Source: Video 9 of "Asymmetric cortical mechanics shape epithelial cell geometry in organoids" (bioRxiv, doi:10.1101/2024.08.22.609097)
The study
The authors grow MDCK II (dog kidney epithelial) cells in Matrigel as cysts, a single layer of cells around a fluid-filled lumen. They measure the actin and myosin cortex on the apical (lumen-facing), lateral and basal (outer) sides of cells, and compare cell shapes with computer simulations.

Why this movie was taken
It is one of the drug perturbations. A living cyst was treated with 100 µM C8BPA, a polyamine compound used as an enhancer of actin polymerisation. Cells express actin-GFP (grey; brighter means more actin signal). Single panel, spinning-disk confocal, one section through the cyst. The clock is hh:mm, from 00:00 to 12:30; 51 frames, so about 15 min apart if evenly spaced. Scale bar 5 µm. The video caption gives cyst age as 10 days, the main methods 5 days. It is not stated whether 00:00 is before or after drug addition. No control cyst is shown.

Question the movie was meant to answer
What happens, if anything, to the actin signal and to the shape of the cells and cyst during C8BPA treatment?

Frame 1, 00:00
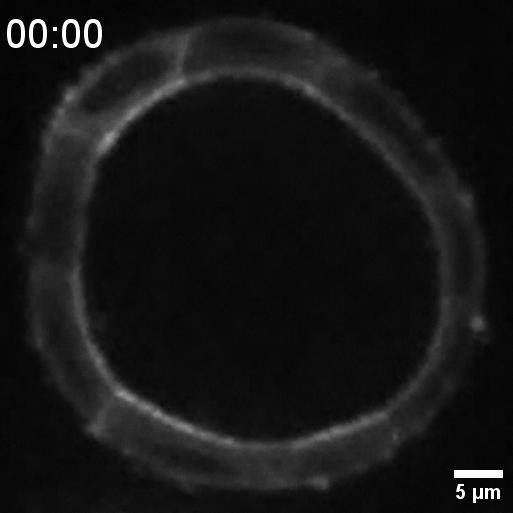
The MDCK cells form a closed epithelial monolayer around a fluid-filled lumen, with their apical sides facing the fluid and their basal sides facing the Matrigel. In such cysts, ion pumping is known to draw water inward, and the resulting pressure stretches the wall. Cortical actomyosin tension and cell-cell adhesion resist that stretch, so cell shape reflects the balance among apical, lateral and basal cortices and the lumen. C8BPA should shift this balance by promoting filament assembly, but actin-GFP marks both monomers and filaments, so a brighter cortex would mean more actin there, not directly more tension.

At 00:00 the cyst is intact and polarised. The apical cortex carries the strongest actin, as a nearly continuous smooth line around one open lumen about 37 µm wide. The basal cortex is fainter and ragged, with small actin-rich spots or protrusions against the matrix, and only a few lateral contacts stand out. The cells are low, roughly 5 µm tall and, where both borders are visible, clearly wider than tall, which fits a wall stretched by its lumen. Apical actin differs between neighbours, perhaps through unequal expression of the reporter or real cortical differences. Because the time of drug addition is unknown, this may not be an untreated baseline.

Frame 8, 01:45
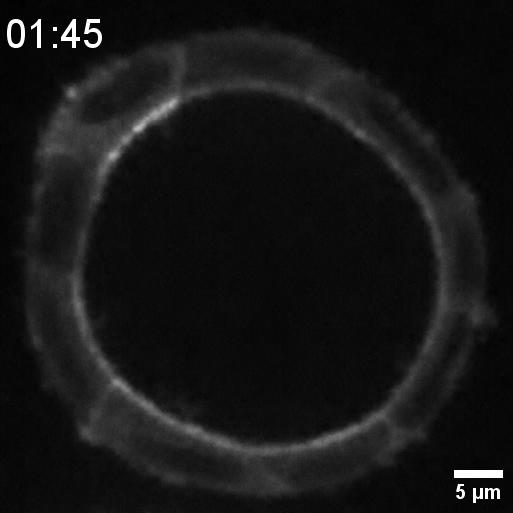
The cyst reorganises apical actin locally, mainly in one cell, while its overall architecture holds. From about 01:00 this cell's apical cortex brightens and thickens next to one lateral contact. By 01:45 the strong signal spans its lumen-facing side as a beaded band ending at that contact, while the neighbour's apical cortex stays faint. Filaments are probably being assembled or bundled there, perhaps in microvilli or contractile clusters. C8BPA could cause this, but about two thirds of the apical contour brightens little, so a spontaneous actin change or a slight shift of the section remains possible.

The lumen's flatter facets and corners round out, most clearly from about 01:00, while its section shrinks slightly, by about 5% in area (its longest span falls from about 39.5 to 38 µm). Because the outline gets rounder as it gets smaller, apical tension has probably become more even between cells; rising pressure fits less well, and a different section could look similar. Basal and lateral cortices show no general actin gain, although one basal spot across the cyst grows into a small faint protrusion. The monolayer stays sealed.

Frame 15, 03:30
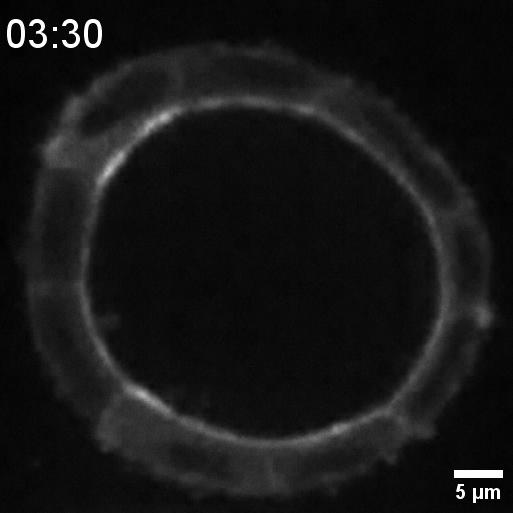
The cyst keeps concentrating apical actin most strongly in particular cells, but a weaker rise now spreads around about half of the lumen. Apical signal steps up at 02:15 and stays up, while the basal cortex does not follow. Diffuse signal rises at the same step, so part of it may be imaging, but the growing apical-to-basal contrast fits real apical enrichment.

The cell that brightened first holds its dense band throughout, which makes a momentary shift in section a weaker explanation. The beads merge into a smoother band by about 02:15-02:30, and by 03:30 it is uneven again, with two strong stretches and a dimmer middle. Its filaments are probably still turning over or being rearranged. From about 03:00 a second cell, across the lumen, gathers its already fairly strong apical actin into a patch roughly 5 µm long beside its lateral contact.

The lumen outline bends again near some cell contacts, notably beside the first bright cell. Uneven apical tension could do this, but actin-GFP alone cannot show it. The lumen section is now about 10% smaller in area than at 00:00 and slightly shorter along one axis at 03:30 (about 35 versus 37 µm). Slow fluid loss or section drift could explain this. The monolayer remains closed.

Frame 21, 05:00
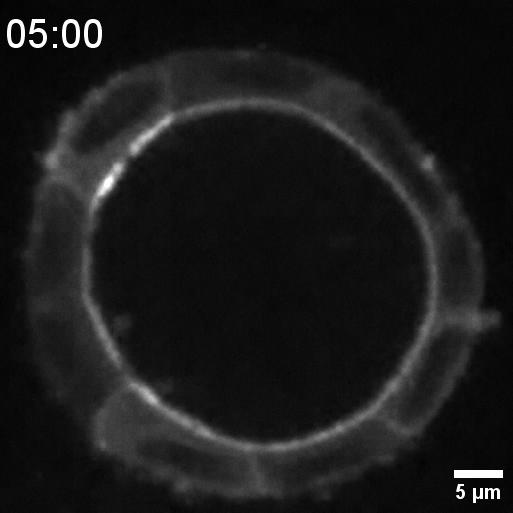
The cyst now carries more apical actin around most of its lumen: about three quarters of the apical contour is clearly brighter than at 00:00, while basal signal has hardly changed. Some of this is probably the same cortex packed into a smaller circumference, but the gain is larger than the shrinkage, so net apical recruitment is likely.

The first bright cell packs its actin mostly toward the contact opposite the one where it first brightened; the neighbour there is also faint (the faint neighbour). A dense spot from about 03:45 breaks into beads by 04:30, and by 05:00 it is a thick cluster separated by a gap from a second strong stretch. The filaments are probably being bundled and rearranged as well as accumulating. Its apical side flattens but stays about 12 µm long, so it does not constrict. Its contact with the faint neighbour shifts about 2 µm toward that neighbour at the apical end and becomes oblique, perhaps from uneven tension, cell movement or a section shift.

The second cell's patch weakens around 04:15, then partly recovers. Across the cyst, the contact with the small basal protrusion gains lateral actin, and the protrusion extends again to about 2 µm from 03:45. The lumen is about 35 µm across both ways because its longer axis has narrowed, and its area is now about 15% below 00:00.

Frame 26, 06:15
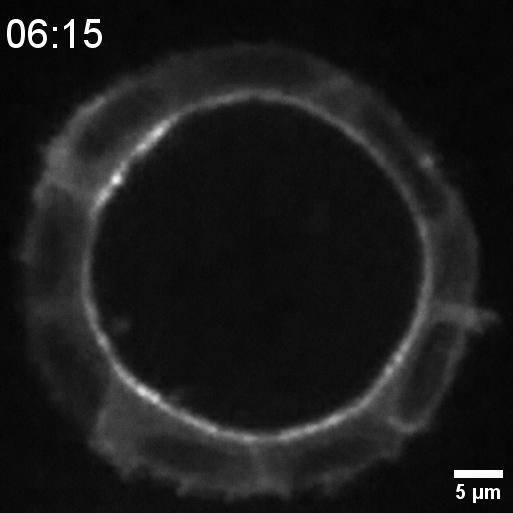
The cyst adds apical actin in the cell beside the contact bearing the basal protrusion, which began as one of the faintest: its apical cortex becomes beaded and roughly a quarter brighter than at 05:00, about twice its 00:00 level or more. The apical-to-basal contrast rises again around the cyst, so the enrichment reaches beyond the two bright cells.

In the first bright cell, the dense cluster beside the faint neighbour has shrunk by 05:15 and gives way to beads. By 06:15 a small spot and a strong stretch toward the opposite contact remain, so the packing I noted earlier was reversible. Filament turnover or sliding probably contributes. This cell's apical side still spans about 12 µm, giving no sign of constriction. The second cell keeps its patch. The protrusion is still there, so it is more lasting than a brief flicker.

The lumen corners at two contacts, sharpest around 05:30-06:00, soften by 06:15, perhaps as local tension evens out or the section shifts. The lumen stays sealed and about 35 µm wide, losing only about 2% of its section area over this interval.

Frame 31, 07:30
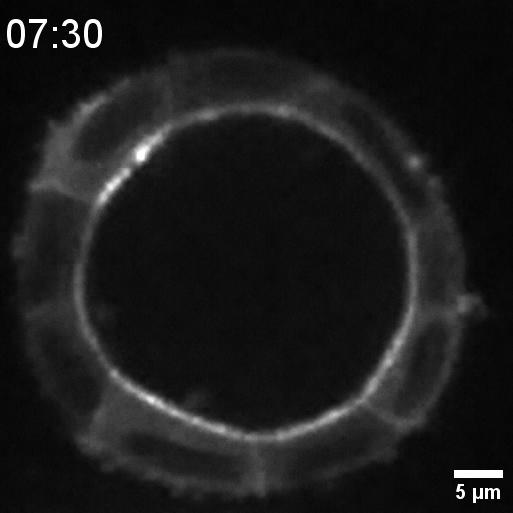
The cyst bends its lumen more sharply at several cell contacts while the lumen gets smaller. The corner below the protrusion-bearing contact returns by 06:30-06:45, and by 07:30 cells along that half have nearly straight apical sides meeting at angles. Lateral cortices pulling junctions outward, or lower luminal pressure, could produce this. Some of these contacts show clearer actin lines, which fits lateral tension but could also reflect a changed section. Mostly after 07:00 the lumen narrows along both axes, from about 34.5 to 33.5 µm, losing some 6% of its section area since 06:15. The wall thickens slightly, so modest fluid loss with cells becoming taller fits better than bending alone, though one section cannot prove it.

Apical actin is strong along that faceted half, including the cell beside the protrusion, whose apical cortex is now more than twice as bright as at 00:00. The first bright cell again rebuilds its apical actin: a dense spot forms away from the faint neighbour at 07:00, and a beaded band fills the stretch toward that neighbour by 07:30. The second cell's patch spreads into a more even band. Across the cyst, the basal protrusion shortens into a knob and its lateral actin weakens, so it is partly withdrawing or leaving the section.

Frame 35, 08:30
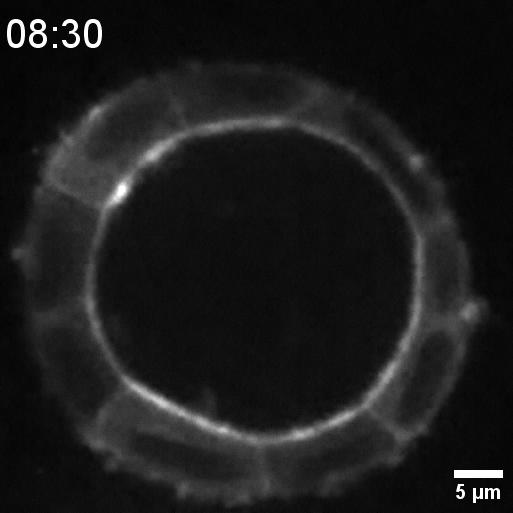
The cyst's faceting now spreads to the half that had stayed round. By 08:30 the cell next to the first bright cell has a nearly straight apical side between two contacts, and lumen corners mark both ends. The lumen shortens steadily along the axis through this cell, from about 33.5 to 32 µm, while its other axis loses only about 0.5 µm. The outer outline shortens by about the same amount along that axis, so the wall there is not thickening inward: the whole cyst is flattening, or the section is tilting or moving off the equator. Lower luminal pressure, letting lateral cortices pull junctions outward, would also fit the straighter facets, but it would not by itself choose one axis.

The first bright cell reverses its apical pattern again: the spot farther from the faint neighbour fades after 07:45, and by 08:00 a dense spot sits beside that neighbour's contact and persists. Its apical side remains about 11 µm long, so repeated filament turnover or bundling still produces no clear constriction. The basal knob persists as a compact actin-rich spot, so it has not fully withdrawn. Apical actin around the cyst holds its raised level of about 1.5 times that at 00:00, without a clear further gain.

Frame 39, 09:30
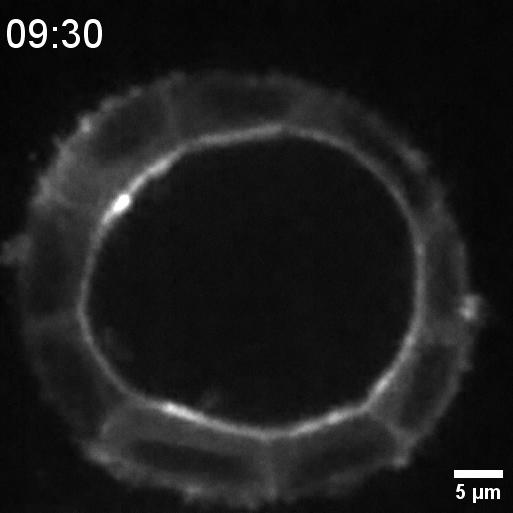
The cyst changes shape here more than it loses lumen area. Mostly after 08:45, the lumen shortens from about 32 to 30.5 µm along the already shorter axis and lengthens from about 33.5 to 34.5 µm along the other, and the outer outline changes the same way. The whole cyst is therefore becoming oval, while its lumen section loses only about 2%, so falling pressure explains little of this hour's change. Uneven cortical tension around the wall, or uneven resistance from the matrix, is a better guess, though cyst rotation or a shifted section remains possible. Corners sharpen at the faint neighbour's far contact and where the first bright cell meets its other neighbour.

The first bright cell keeps its dense apical spot all hour, so this cluster is steadier than before, while its other spot spreads into a band by 09:00. Its apical side remains about 11-12 µm long. The lateral contact beside the faint neighbour loses its distinct actin line, probably by tilting or leaving the section. The second cell regathers apical actin into a patch, and the faint neighbour enlarges a small basal spot into a protrusion of about 2 µm.

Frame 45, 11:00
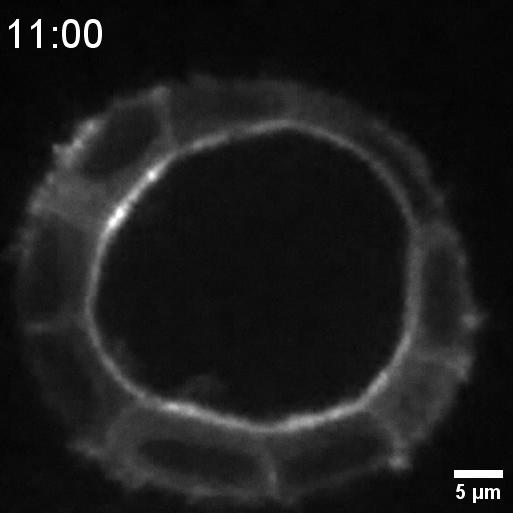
The cyst thickens part of its wall inward, and its lumen gets slightly smaller. Mostly after 10:15, the lumen narrows from about 34.5 to 33 µm along its longer axis, while the other stays near 31 µm and the outer diameter barely changes. The knob-bearing cell grows from roughly 4.5 to 6 µm tall, and its apical side becomes straighter. Modest fluid loss would let stretched cells become taller, so the falling-pressure idea deserves some weight again. However, its neighbour loses its dark interior (probably the nucleus) by 10:30 and shows a sharper lateral contact by 10:45, so cells are probably also moving relative to the section.

The first bright cell spreads its dense apical spot into a beaded band with two strong stretches, without constricting. Basal actin beside this region gathers into a patch about 5 µm long from about 10:30. The second cell's patch evens out, while the knob dims and the faint neighbour's protrusion largely disappears, so actin is redistributing locally rather than rising throughout the cyst.

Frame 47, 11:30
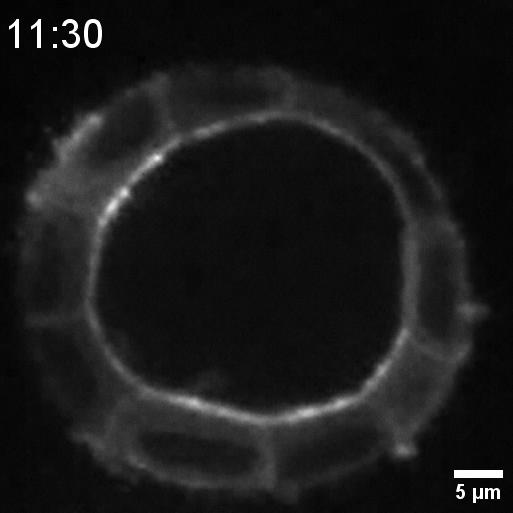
The cyst keeps bending its lumen inward at the knob-bearing cell, with only a slight further narrowing along the longer axis, from about 33 to 32.5 µm, while the other axis stays near 31 µm. By 11:30 the lateral contact beside this cell shows a continuous curved actin line ending at a sharper lumen corner. Lateral tension pulling the junction outward would fit. However, another contact and a dark cell interior also come into view elsewhere in the wall, so cells are probably still shifting relative to the section, and the narrowing is too small to show fluid loss.

The knob, which I described as dimming, re-extends to about 2-3 µm by 11:15 and persists, so this basal protrusion is dynamic rather than withdrawing. The first bright cell concentrates apical actin into two spots at 11:15, then spreads it into beads by 11:30, without constricting. Basal actin also gathers near its border with the faint neighbour. These gains remain local, and the monolayer stays sealed.

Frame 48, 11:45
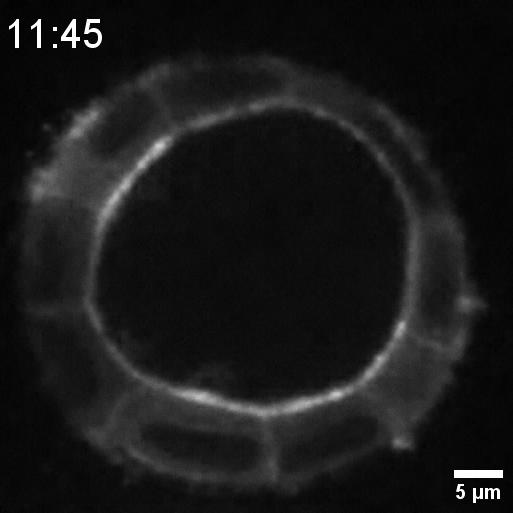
The cyst partly relaxes the inward bend I described at 11:30. The knob-bearing cell's apical side is less straight and the lumen corner at its lateral contact opens into a smoother curve. The next corner along the wall, at the contact with a small basal spot, also softens, while the sharp one between the two neighbouring cells with dark interiors persists. The lumen regains perhaps 0.5 µm along its longer axis, to about 33 µm, and stays near 31 µm along the other, so the recent narrowing was probably not steady fluid loss. Junction tension may be evening out locally. The whole cyst also moves by almost 1 µm, so a slightly changed section could contribute.

The first bright cell joins its apical beads into a more continuous band, densest toward its contacts, without constricting. Basal actin at its border with the faint neighbour broadens from a spot into a patch, again a local gain. The knob persists.

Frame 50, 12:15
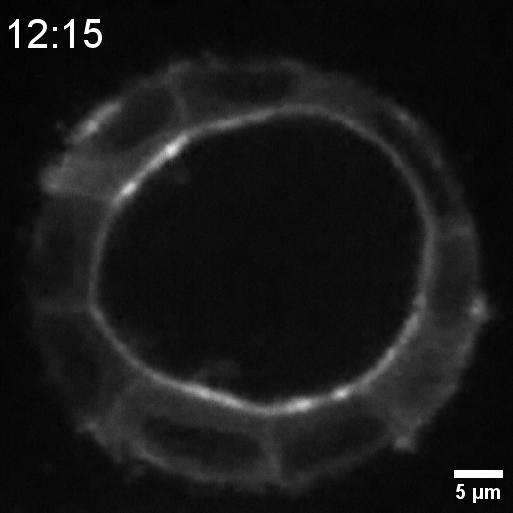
The cyst becomes more oval, mostly after 12:00: the lumen lengthens from about 33 to 34 µm along its longer axis while the other shortens slightly, from about 31 to 30 µm. Its section area stays the same, so this is a shape change and says nothing for or against the slower fluid loss. The wall around the first bright cell and its neighbours bends into straighter facets. Uneven cortical tension could do this, but beside the knob-bearing cell the curved lateral contact fades to a faint line by 12:15, a different contact sharpens at its other side and its dark interior dims. Cell movement relative to the section therefore probably explains part of the change.

The first bright cell breaks its continuous apical band into a dense spot away from the faint neighbour at 12:00, then adds a second near that neighbour by 12:15. Its apical side is about 10 µm long, perhaps 1-2 µm less than in earlier hours, which is still too little to call selective constriction. A cell with a dark interior also gathers two apical spots. At the faint neighbour's border, basal actin rounds into a compact bulge, while the knob persists. Over this half hour actin rearranges locally; apical signal around the cyst stays above its 00:00 level.

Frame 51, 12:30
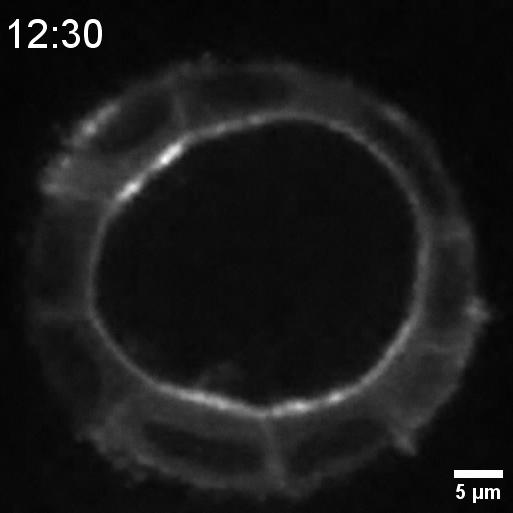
The cyst holds its oval, faceted shape, about 34 by 30 µm across the lumen, with almost no further loss of lumen section. The corner between the two cells with dark interiors sharpens where their lateral contact now meets it as a clear line, which fits lateral tension pulling against apical tension. Near the knob a lateral contact line also appears, so the section is probably still shifting relative to the cells. The first bright cell compacts its apical actin into two denser spots with a dimmer middle, without clear constriction. The basal bulge at the faint neighbour's border breaks into smaller spots.

Compared with 00:00, the lumen section is about 30% smaller and more faceted, and the wall has thickened unevenly: it stays about 5 µm near the knob-bearing cell's upper neighbour but reaches 8-9 µm around the first bright and second cells. Slow fluid loss with cells becoming taller would fit. A section drifting off the equator should not by itself enlarge the wall's own area, which has grown by roughly a fifth, so drift probably contributes without explaining everything. Apical actin is still about a quarter brighter than at the start over much of the lumen, after a higher peak around 06:15-08:30, while basal actin is not. Without a control cyst none of this can be assigned to C8BPA.

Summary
The MDCK cyst balances luminal pressure, which stretches the wall, against cortical tension on the cells' apical, lateral and basal sides. At 00:00 its low cells, about 5.5 µm tall, surround a lumen about 37-38 µm wide, with actin strongest apically. One cell enriches apical actin from about 01:00 and remains the brightest, repeatedly rearranging it into bands, beads and spots, probably by filament turnover and bundling. A second cell forms a patch from about 03:00. Around these, apical actin rises along most of the lumen: the typical apical signal climbs by more than half by 06:15-08:30, then falls back to about 25-30% above the start. Basal signal stays level overall, although a basal protrusion extends by 05:00, shortens to a knob and re-extends by 11:15.

The lumen section shrinks steadily, by about 15% by 05:00, 24% by 08:30 and 29% by 11:00, then hardly changes. It becomes faceted from about 07:30 and oval from about 09:00, ending near 34 by 30 µm. The wall averages about 7.5 µm at the end, but thickens unevenly, from almost no change on one side to 8-9 µm on the other. The monolayer stays closed. Slow fluid loss with rising relative cortical tension would fit. Section drift probably contributes, but most lateral contacts stay traceable and the wall's own section area grows by about a fifth, which drift alone should not cause.

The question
The movie answers this partly. Apical actin rises broadly but unevenly: at 05:00-08:30 about three quarters or more of the apical contour is at least 20% brighter than at 00:00. The largest relative gain, more than twofold, is in the initially faint cell beside the basal protrusion. Part of the gain is the cortex packing into a circumference about 16% shorter, and small brightness steps in diffuse signal suggest some imaging variation, but the basal cortex does not follow. The lumen gets smaller and more angular and many cells become taller (00:00, 08:30, 12:30), while the cyst stays intact.

Whether C8BPA causes this is not answered: there is no matched control, the time of addition is unknown, and one section cannot measure volume. In the study's latrunculin A movie, loss of actin filaments dims the apical cortex and widens the lumen, the opposite direction. That makes an effect of added filaments plausible, not proven. Actin-GFP brightness also does not measure polymerisation or tension.

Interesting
First, the brightest cell also has a brighter interior and later gathers basal actin, seen at 08:30 and more broadly at 11:30 and 12:30, while its neighbour stays faint. Cysts in the same study show single cells with bright apical patches before any drug, so unequal reporter expression or ordinary cell differences may explain the contrast between cells. The pattern is clear, the cause uncertain. An unrelated membrane marker and phalloidin staining could separate these.

Second, that cell's apical side shortens only from about 11-12 to 10-10.5 µm, no more than the lumen outline as a whole. Its actin may therefore build microvilli or non-contractile bundles instead of driving selective constriction. I am moderately sure of the lengths. Ezrin and myosin imaging, with laser cuts of the apical cortex, would test this.

Third, the regions that thicken most tend to be those that gain apical actin, while the side near the knob-bearing cell's upper neighbour does neither. The match is loose and comes from one cyst, but it could mean that local apical tension makes cells taller. Whole-volume imaging of many treated and untreated cysts would test it.

Fourth, faint material lies in the lumen against the apical surface, near the second cell from about 01:45 and still at 12:30, and elsewhere at 05:00. It could be apical protrusions, shed fragments or out-of-focus membrane. I am fairly sure it is present, but not what it is. Fast z-stacks with membrane and death markers would distinguish these.

